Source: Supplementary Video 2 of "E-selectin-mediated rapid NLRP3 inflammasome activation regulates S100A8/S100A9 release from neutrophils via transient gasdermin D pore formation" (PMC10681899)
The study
The authors ask how neutrophils release the cytosolic alarmin S100A8/S100A9 during inflammation, and test whether the pore-forming protein gasdermin D (GSDMD) and the inflammasome play a part, using isolated mouse and human neutrophils and living mice.

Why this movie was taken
It is part of the in vivo test of GSDMD. Male mice were given TNF (500 ng) into the scrotum to inflame the cremaster muscle; 2 h later, postcapillary venules of the muscle were filmed in the anaesthetised animal by intravital microscopy. Top panel: wild type (WT). Bottom panel: Gsdmd-/- mouse, lacking GSDMD. The image is greyscale and no fluorescent marker is described. Numbered line-and-circle overlays (white in WT, green in Gsdmd-/-) are present in the last frame; the paper does not explain them, but they are probably tracks of single cells. Printed clock in seconds, 0.00 to 9.96 s over 250 frames (about 0.04 s per frame). Scale bar 30 µm. The sequences are described as representative.

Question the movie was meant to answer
How do leukocytes roll along and adhere to the walls of inflamed venules in mice with and without GSDMD?

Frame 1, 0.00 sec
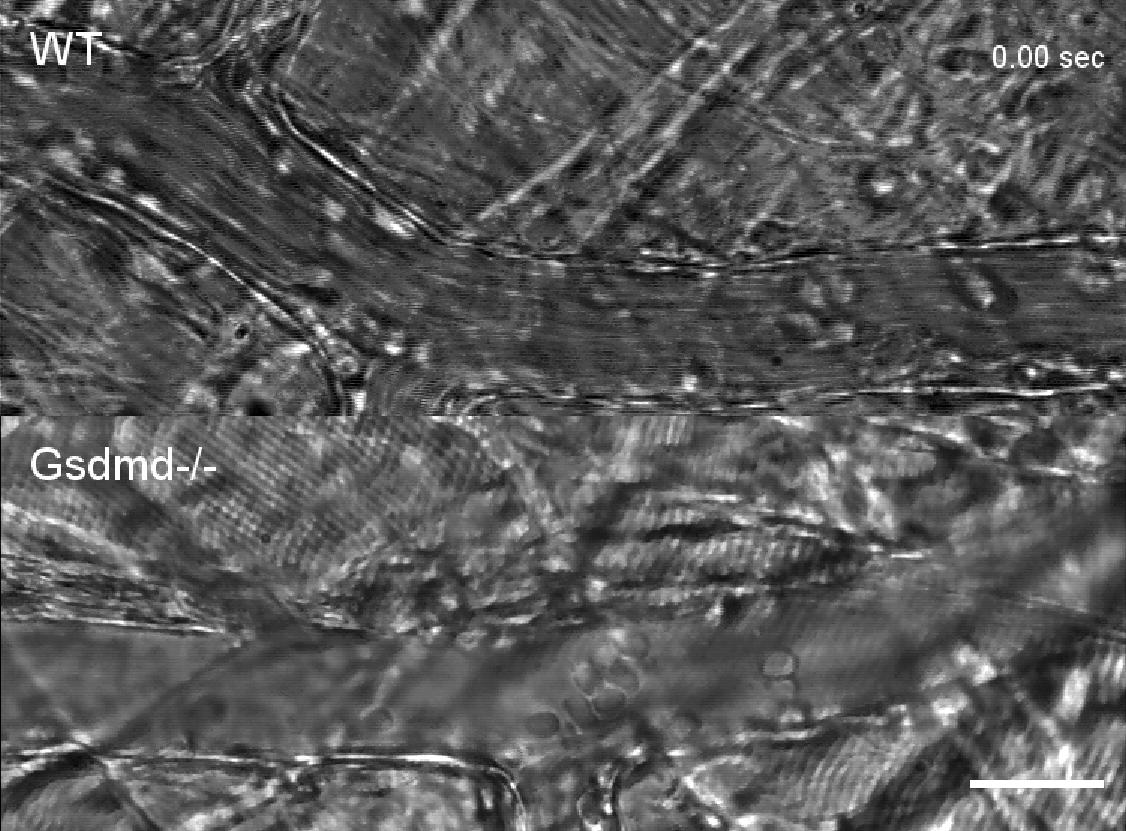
Each panel shows a postcapillary venule running through cremaster muscle, whose striated fibres are clear around the Gsdmd-/- vessel. The endothelium encloses a lumen roughly 25 to 35 µm wide, and each venule joins a side branch. In other work, TNF makes venular endothelium display selectins and ICAM-1. Neutrophils tether and roll on the selectins through short-lived bonds, then arrest when their β2 integrins become activated. E-selectin engagement also triggers S100A8/S100A9 release, which signals back through TLR4 to activate those integrins and slow rolling. If GSDMD pores are the exit route, neutrophils lacking GSDMD should roll faster and arrest less often, although other cells in this mouse lack GSDMD too.

Two hours after TNF, both venules already hold rounded cells about 7 µm across, the size of leukocytes. In WT, a few lie in the straight segment downstream or upstream of the junction, while fine streaks along the lumen suggest fast-moving red cells. In Gsdmd-/-, a cluster sits near the side-branch opening with a separate cell further along. Their sharp outlines, against a blurred bloodstream, suggest that they move slowly and are probably interacting with the wall. One frame cannot separate rolling from arrest, and the unlabelled cells are only presumably neutrophils.

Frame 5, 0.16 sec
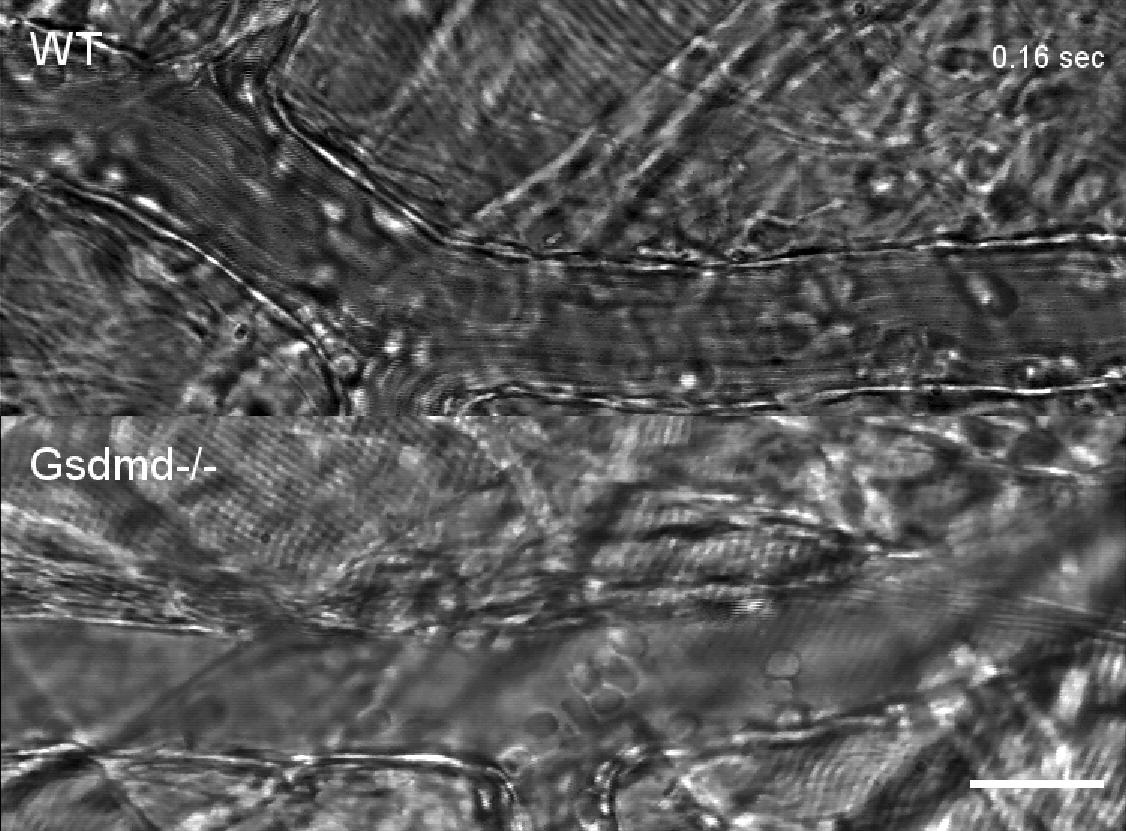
In both venules the wall is holding most of the visible leukocytes against the flow. The paired cells and the elongated cell in WT, and the cluster in Gsdmd-/-, keep their places on the wall to within a few tenths of a micrometre. In other venules, free cells travel at hundreds of micrometres per second or more, which would carry them several cell lengths in 0.16 s. These cells are therefore bound, though very slow rolling would still look like arrest.

The separate Gsdmd-/- cell is not quite still. It gains about 1 µm on the neighbouring wall and on a cell adhering there, roughly 7 µm/s, so it is probably rolling slowly on selectin bonds.

A small bright body, possibly a leukocyte, lies beside the far wall of the Gsdmd-/- venule, opposite the side branch. It creeps for three frames, then jumps and smears, covering roughly 8 µm in all. In flow chambers, a rolling neutrophil jumps forward when one of its load-bearing tethers breaks (PMC4928115), and such a break could produce this slip. One such move says nothing yet about GSDMD.

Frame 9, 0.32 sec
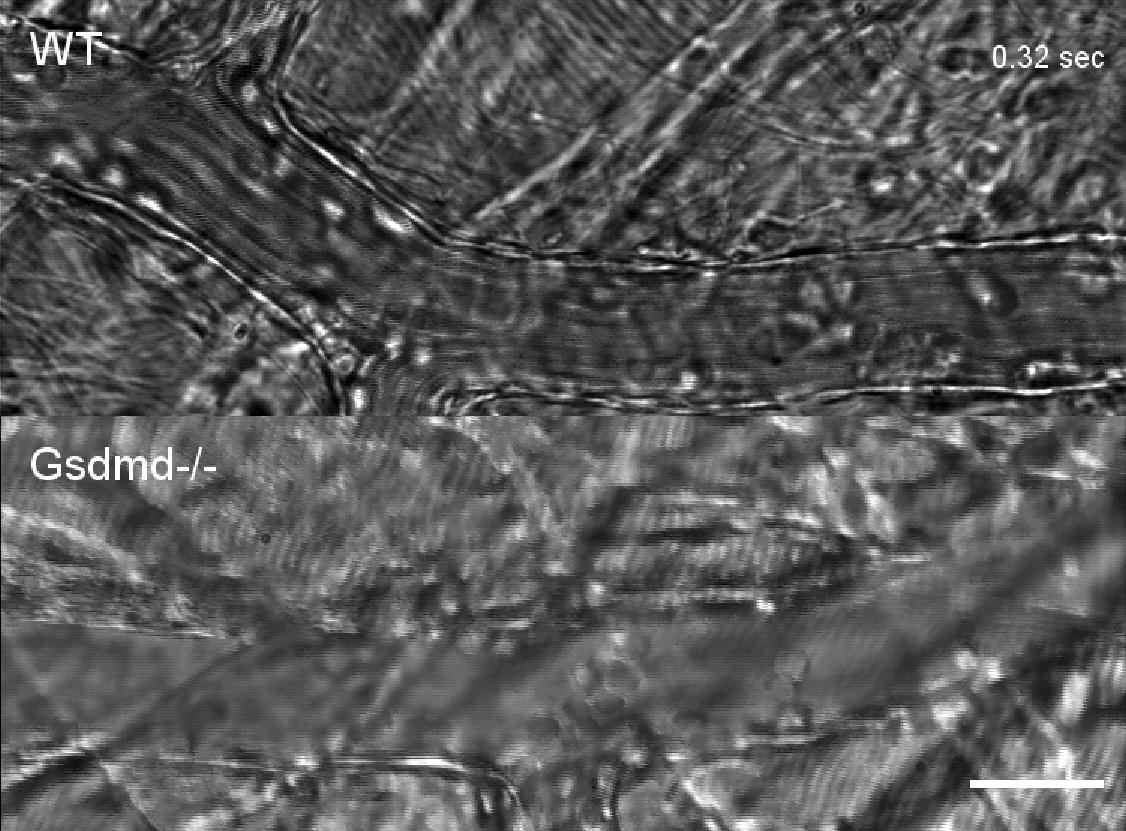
Both venules still hold their visible leukocytes, but one Gsdmd-/- cell keeps rolling slowly. In WT, the paired cells, the elongated cell and those along the wall stay within about a micrometre over this 0.16 s, although streaks along the lumen show that blood is still flowing. That favours firm or very slowly shifting contacts, but TNF-induced slow rolling, known from other venules, would cover only about a micrometre in this time.

In Gsdmd-/-, the muscle shifts by nearly a micrometre across the vessel and carries the cluster with it. The separate cell moves with it too, but also gains about 1 µm along the endothelium on its adherent neighbours, again about 6 µm/s. The last frame is blurred and torn by tissue motion.

The small bright body at the far wall advances about 3 µm, part of it shared with the muscle, then stays put from about 0.24 s. If it is a leukocyte, new selectin bonds may have caught it after the slip. No firm genotype difference is evident yet.

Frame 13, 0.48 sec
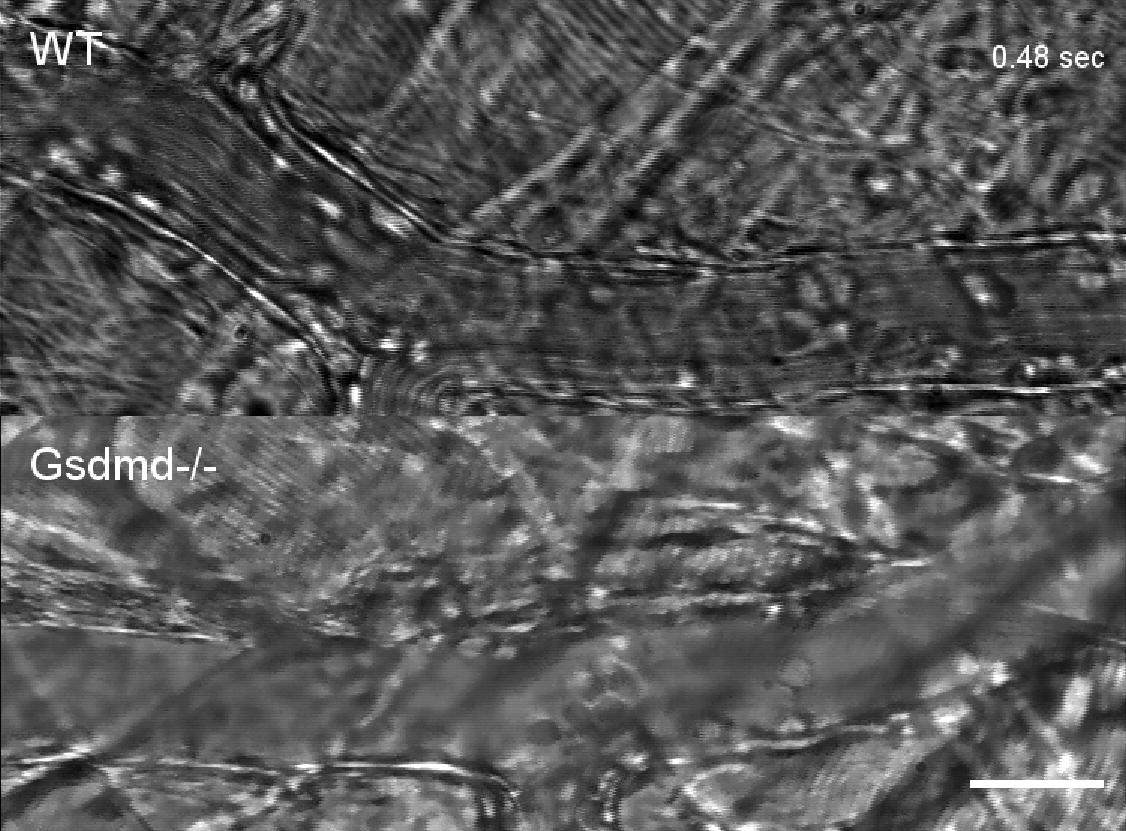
The Gsdmd-/- endothelium now supports clear rolling at the near wall, while the WT wall keeps its leukocytes in place. A round Gsdmd-/- cell beside the near wall, just past the side branch, was almost still and now covers about 4 µm in 0.16 s, near 25 µm/s. That is far slower than free flow but fast for rolling after TNF, so it is probably held by a few short-lived selectin bonds with little integrin braking. The separate cell gains another micrometre on the wall, keeping its pace of about 7 µm/s, while the cluster does not move relative to the wall.

The separate Gsdmd-/- cell remains round rather than spread. The thin dark line running from it toward the near wall is part of the outline of a second round cell lying against it, which is not moving, so it need not be a membrane tether.

The small bright body gains only a micrometre or two relative to the wall, so its earlier slip has not become steady rolling. In WT, the paired and elongated cells stay in place.

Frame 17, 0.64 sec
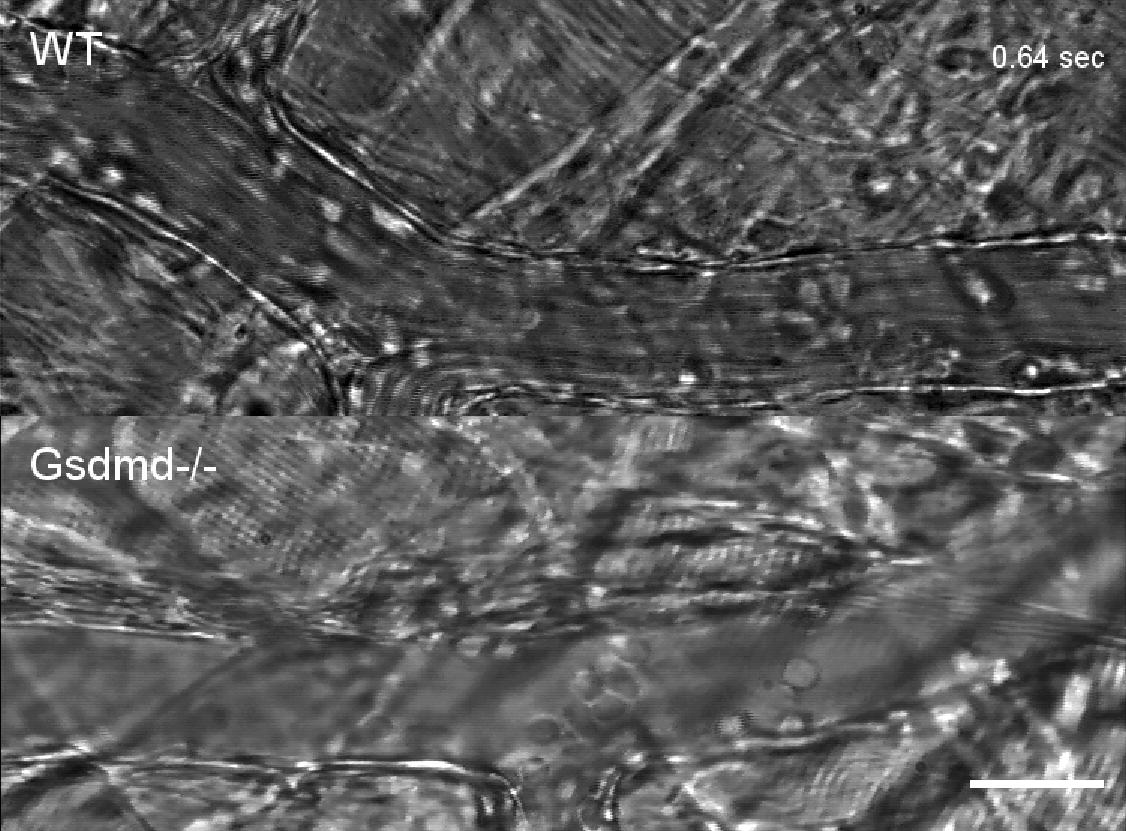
The Gsdmd-/- endothelium keeps one leukocyte rolling fast along the near wall while it holds others. The near-wall cell covers another 4 to 5 µm in 0.16 s, close to 30 µm/s, heading for a cell that adheres farther along that wall. The separate cell slows to about half a micrometre, roughly 3 µm/s, perhaps because more integrin bonds now share the load. Both move relative to neighbouring adherent cells, so tissue motion does not explain them. The cluster stays put.

The separate cell's complete, round outline is clearer now, probably from better focus. It shows no obvious flattening, although neutrophils can arrest through β2 integrins before they spread. The round cell against it stays where it was.

In WT, the paired and elongated cells stay together in their segment, and the cells near the junction move back and forth with the adjacent wall instead of progressing along it. The muscle is probably being moved by breathing, which also changes the focus. One fast roller in one vessel cannot yet separate the genotypes.

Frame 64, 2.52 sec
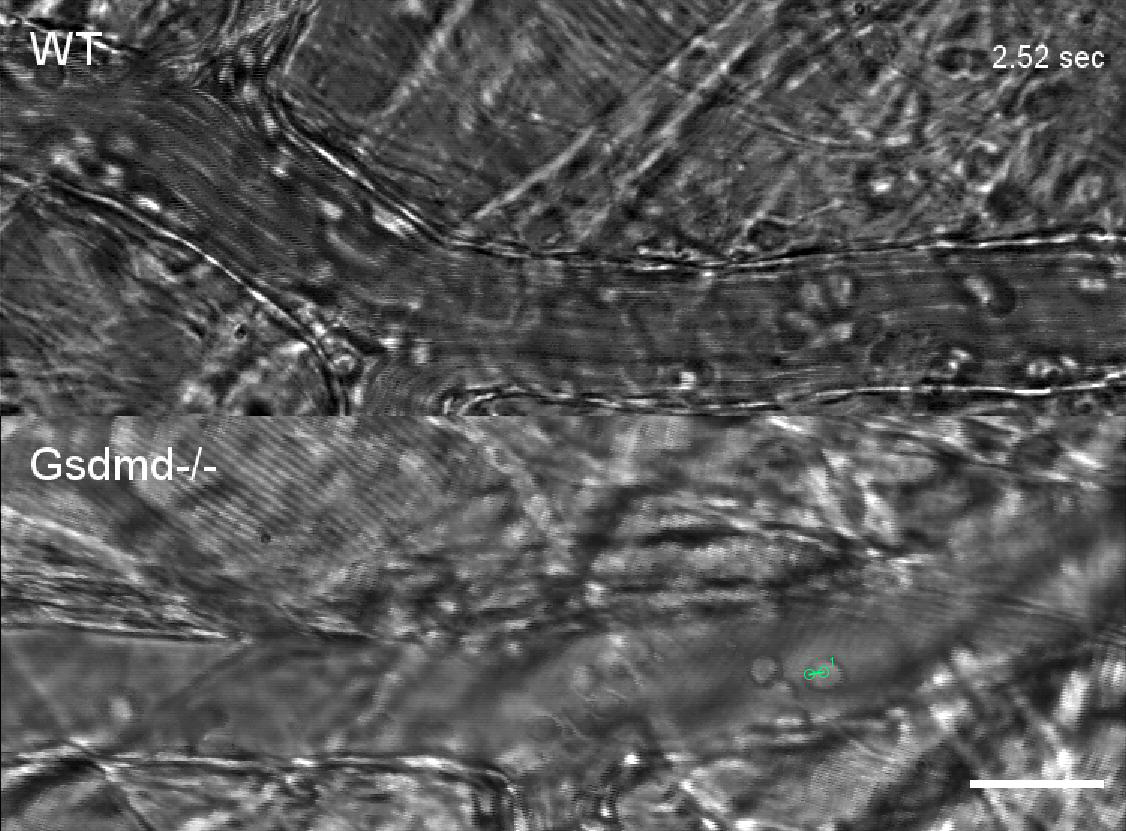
The Gsdmd-/- endothelium lets several leukocytes roll at different speeds, while WT leukocytes hardly move. The separate round Gsdmd-/- cell, now carrying track 1, moves about 5 µm in 1.9 s, near 3 µm/s. A second round cell rolls in behind it from the side-branch region, slowing from roughly 20 to 10 µm/s as it approaches. The near-wall cell reaches the adherent cell at 0.84 s, waits behind it for about 0.4 s, then slips past toward the lumen and is lost from view by 1.6 s. The small bright body resumes its advance along the far wall, about 22 µm in jumps, so it is probably a rolling leukocyte. The cluster and the round cell near track 1 stay bound.

In WT, the paired and elongated cells hold to within about 0.3 µm, favouring arrest. One bright cell near each wall creeps by about 1.6 µm, just under 1 µm/s, so very slow rolling occurs there too.

Blocking S100A8/S100A9 or TLR4 in TNF-treated cremaster venules raised rolling from under 4 to over 7 µm/s (PMC4411303), so faster rolling is the expected direction without GSDMD. The vessels' shear may differ, so this cannot settle it.

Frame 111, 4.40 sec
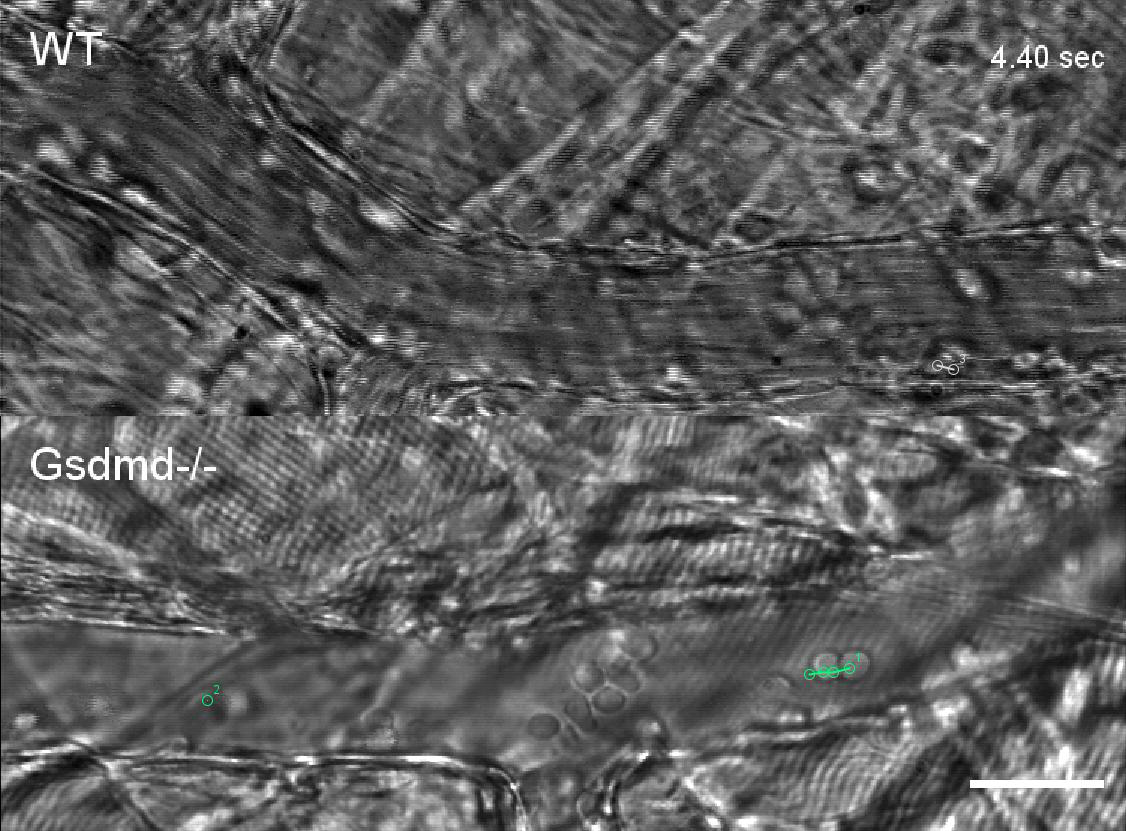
The Gsdmd-/- endothelium now brakes newly arriving leukocytes as they roll. The track 1 cell keeps creeping, about 6 µm further in 1.9 s (roughly 3 µm/s). The cell behind it covers about 10 µm by 3.76 s, draws up alongside, then slows to a similar pace. The leader may be shielding the follower from flow, they may be bound to each other through L-selectin and PSGL-1, or more integrin bonds may have formed. Upstream, a cell later given track 2 has rolled in at about 20 µm/s and slows to 8 or 9 µm/s within a second, so selectin rolling and some braking do not require GSDMD. More bright cells follow it in, and the bright body keeps advancing along the far wall at about 17 µm/s.

The rounded cells at the side branch look sharper and stay there, which argues against a complete loss of arrest.

In WT, the paired and elongated cells move only with the displaced venule, consistent with arrest. One cell near the wall has gained track 3. Its first point was set while a jerk displaced the tissue, so most of its 3 to 4 µm step is not rolling. Relative to the wall, the cell creeps at about 1 µm/s.

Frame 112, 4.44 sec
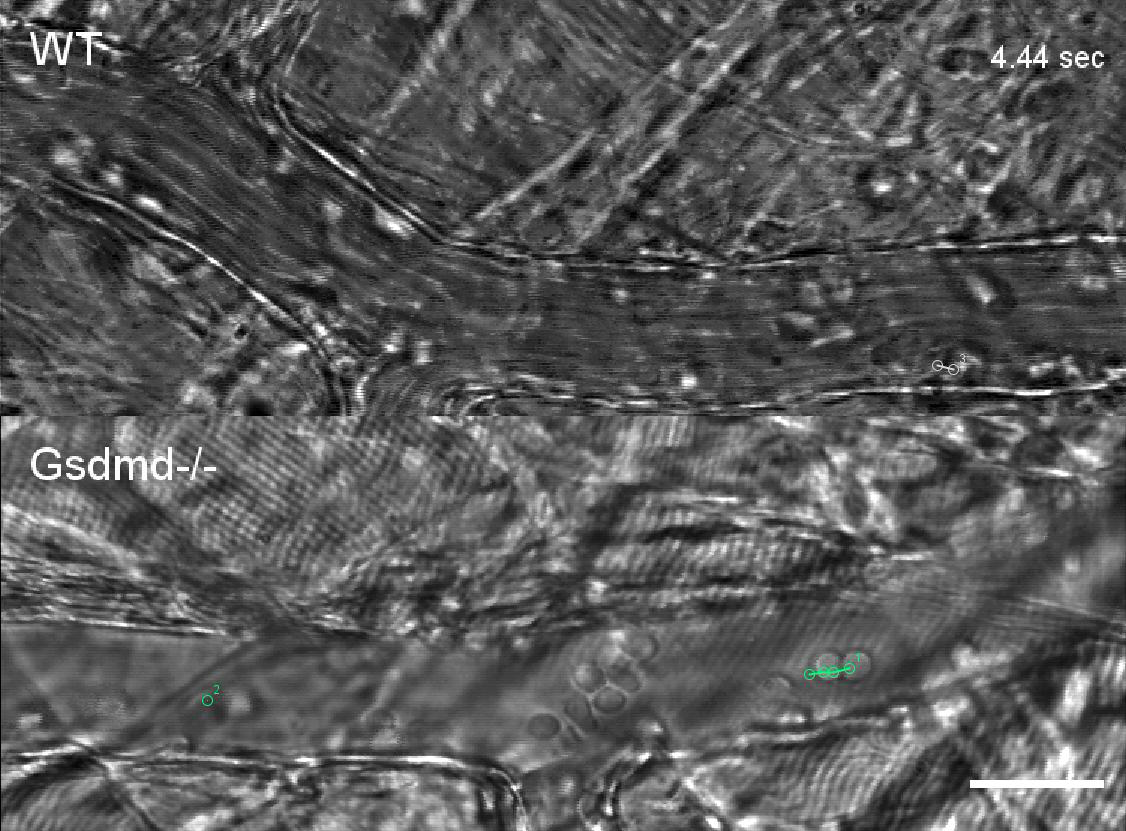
The WT muscle jerks and carries its venule with it, while the endothelium keeps hold of its leukocytes. Within a single 0.04 s frame, the junction wall, the two bright cells beside it, and the paired and elongated cells downstream all move roughly 3 to 4 µm in the same general direction. Rolling would move cells relative to the wall, so this is tissue motion, probably from breathing or heartbeat. The sharper vessel walls point to a change in focus too. This one jerk is as large as the step in track 3, which further weakens the case that the tracked cell rolled.

Flow streaks follow the bend and curve into the side branch, so blood is still streaming past the held cells.

In Gsdmd-/-, the side-branch cluster stays put and the track 1 pair remains side by side. At about 3 µm/s the pair should roll only about 0.1 µm in this time, too little to resolve, so the genotype comparison is unchanged.

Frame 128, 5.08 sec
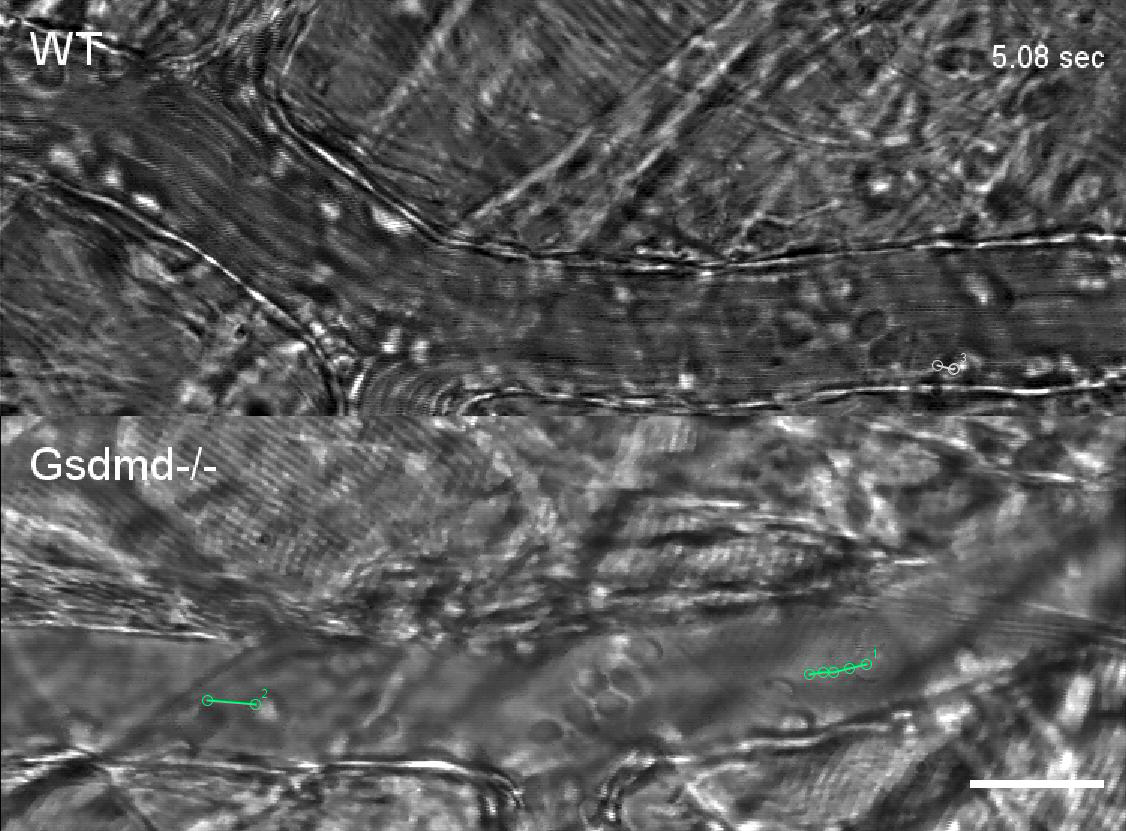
The Gsdmd-/- endothelium continues to support rolling at two speeds, and the slow pair begins to come apart. The track 2 leukocyte advances about 6 µm in 0.64 s, near 9 µm/s, without obvious acceleration or arrest. Such steady travel fits selectin bonds forming ahead as fast as they break behind. The track 1 cell gains 2 to 3 µm. Its follower stays at its side until 4.92 s, then shifts quickly toward the far wall and past it, too fast to appear sharp by the end. Whatever held the follower back, it has probably given way, as when a tether breaks. The side-branch cluster keeps its place. These differences within one venule probably reflect how far each cell's β2 integrins are activated, or local differences in ligand or shear.

In WT, changing focus shows that the "paired cells" I described are part of a group of at least four. The group and the elongated cell make no progress as blood streams by, again favouring arrest, and the track 3 cell gains less than a micrometre. Grouping may mark an adhesive patch of endothelium or leukocytes capturing one another, and Gsdmd-/- has a cluster too.

